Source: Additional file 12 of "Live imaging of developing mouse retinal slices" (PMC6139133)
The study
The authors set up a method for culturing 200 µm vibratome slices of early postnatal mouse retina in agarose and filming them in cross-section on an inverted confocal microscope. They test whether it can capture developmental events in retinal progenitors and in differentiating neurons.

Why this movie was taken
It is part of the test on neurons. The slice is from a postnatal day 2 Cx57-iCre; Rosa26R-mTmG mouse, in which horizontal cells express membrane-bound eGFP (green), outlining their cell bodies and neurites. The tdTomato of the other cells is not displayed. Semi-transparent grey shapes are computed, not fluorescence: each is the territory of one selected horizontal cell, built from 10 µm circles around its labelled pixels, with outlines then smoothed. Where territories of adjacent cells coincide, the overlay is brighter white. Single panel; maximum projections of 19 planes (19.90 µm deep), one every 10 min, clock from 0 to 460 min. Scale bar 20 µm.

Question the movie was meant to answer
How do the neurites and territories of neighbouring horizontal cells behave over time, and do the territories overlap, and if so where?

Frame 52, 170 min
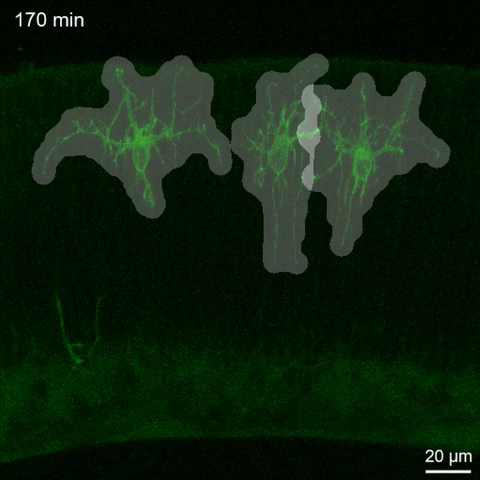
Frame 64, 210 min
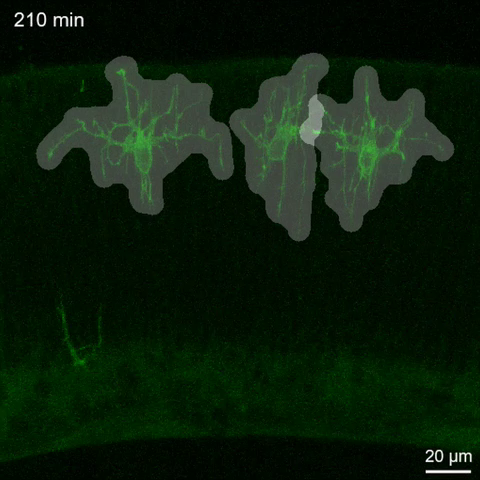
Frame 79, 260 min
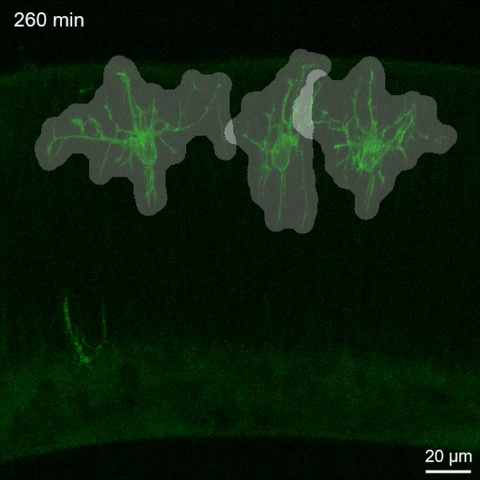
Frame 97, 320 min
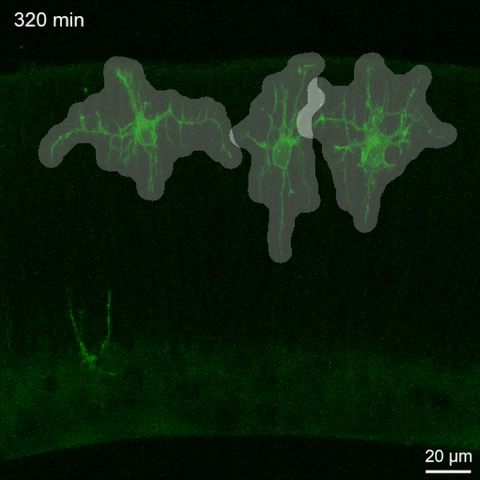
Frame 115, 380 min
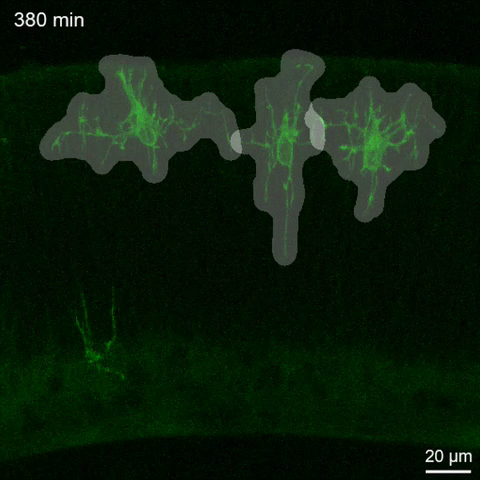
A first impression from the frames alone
An unexplained labelled arbor assembles: upright processes joined by a node, with a branch in the inner plexiform layer. Seen: at the start there are two thin upright processes, only one clearly reaching the layer edge. Their bases become linked, a node brightens, a side branch runs into the layer by about 350–380 min, and late frames show at least one extra upright process beside the original pair. No soma is identifiable and the cell was not selected. Its brightening runs against the fading background. Inference: a displaced horizontal cell, an amacrine cell with stray recombination, or glia or vessel-associated label are possible. If it is a horizontal cell, an arbor directed at the wrong plexiform layer would be notable. Slow movement into the imaged depth could mimic assembly.

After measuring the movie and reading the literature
Stray labelled arbor remodels in the inner retina
In one mouse retina slice where only horizontal cells are expected to glow green, one branched fibre cluster with no visible cell body changes shape and gains branches over about eight hours at the edge of the inner synaptic layer, and the cell it belongs to cannot be identified.

What cannot be decided comes first. There is one arbor in one slice, only projections, no marker and no visible cell body. The remodelling is seen; the cell type and its cause are untested.

Horizontal cells belong in the outer retina, and in this mouse line only they should turn green. Yet a green arbor sits at the lower left, at the outer edge of the inner plexiform layer (IPL), for all 460 min. It starts as two upright processes. A bright node forms from about 120-130 min, spurs appear beside it, the processes join, and a branch enters the IPL from about 300 min. After correction for sideways drift, traced length rises from about 50 to 95 um while control boxes give zero from 120 min. The IPL branch exceeds 3 SD of control boxes in 16 of 17 frames from 300 min, against 2 of 30 before. Upright processes go from two to three, and the left one shortens from 36-43 to 23 um. The lower arbor brightens fourfold while the layer around it halves.

Growth or drift through focus? One process shortening while others appear argues for real remodelling. Two apparent reversals are weaker than they look: the early extension along the layer edge is significant in only 2 of 5 frames, and the fading of the bridge was not confirmed by measurement. Layer texture also changes with time. Some depth drift may therefore add to the gain.

Whose arbor is it? The node, 2-4 um wide, is not a soma. Shape and place best fit an amacrine-type cell: neonatal starburst cells have arbors in both the IPL and the nuclear layer. That needs off-target recombination, against reports that this Cre line is specific. A displaced or migrating horizontal cell is the main rival. The tdTomato signal on the arbor declines, as after recent recombination, but control pixels show a similar early excess, so this stays a hint.

The paper does not mention it. Fig. 7a shows the left process at time zero without comment, and the other panels concern only the outer cells. Additional file 9 is the same recording; files 10 and 11 are cropped to the outer retina, so there are 0 independent repeats. Calbindin also marks inner cells at P0, so identity would need several markers.

Verdict: real, unreported, single case. Its use is a caution that green need not mean an outer horizontal cell in this slice at P2. A horizontal cell arborising in the wrong layer is not excluded, but not favoured.

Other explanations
1) Displaced or migrating horizontal cell, soma out of depth, about 30%. For: driver specificity; horizontal cells travel basally before returning apically (introduction read); dynamics resemble the horizontal cells in view. Against: no soma; IPL branch present in 16 of 17 late frames. 
2) Terminal tuft of a descending neurite of a deeper outer horizontal cell, about 10%. For: uprights fade upward. Against: neurites in view stop well short, no continuity. 
3) Wholly pre-existing arbor drifting into depth, about 10%. For: sideways drift, texture decorrelation, two reversals not confirmed by measurement. Against: left process shortens while new branches appear in the same arbor. A partial contribution is likelier than a full one. 
4) Glia or vessel, about 5%. For: radial uprights. Against: branching, spurs and IPL branch. 
5) Global display rescaling: ruled out, because IPL background and control boxes fall while the arbor rises.

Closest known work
Nearest, opened in passages: PMC5931800 - neonatal mouse starburst cells with arbors in both IPL and nuclear layer, mostly lost by P2-3. Same: shape, place, age. Differs: fixed tissue in the passages read, ChAT/Isl1 label, identified somata. Left as new: one live 460-min sequence, in a Cx57-iCre retina, of unknown cell type. 
Others opened in passages: PMC4785380 - Cx57-iCre; with mT/mG eGFP only in horizontal cells (conflicts with an off-target reading; age of its retinae not checked). PMC3861464 - different Cx57-Cre, horizontal-cell-only. PMC13079198 - Cx57icre;Ai14 cultures, only calbindin double-positive cells analysed. PMC4529032 - live zebrafish amacrine/horizontal migration and IPL formation. PMC9208757 - live zebrafish horizontal cell migration. PMC8856716 - no passage on Cx57 or Gja10. Abstract only: PMC10626521 - another Cre line ectopically labels amacrine and bipolar cells. Huckfeldt 2009 (vertical horizontal cell neurites) and Poche 2007 were not found in the open corpus, so not opened.

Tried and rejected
Soma search: none at the node. Texture decorrelation as a depth test: ambiguous, since living tissue and shear also lower it. tdTomato loss as proof of recent recombination: undermined by control pixels. Total window signal in the main file: not monotonic, contaminated by IPL background. Fixed boxes for early edge extension and bridge loss: weak and unconfirmed, so I no longer rest the argument on those reversals. Upright-height tracing gave some false heights in controls early (up to 27 um at 0 min), so early heights are less certain. Searches on Lim1 ectopic horizontal cells, Huckfeldt tiling, Fat3 retraction and Cx57 off-target label gave no direct match.

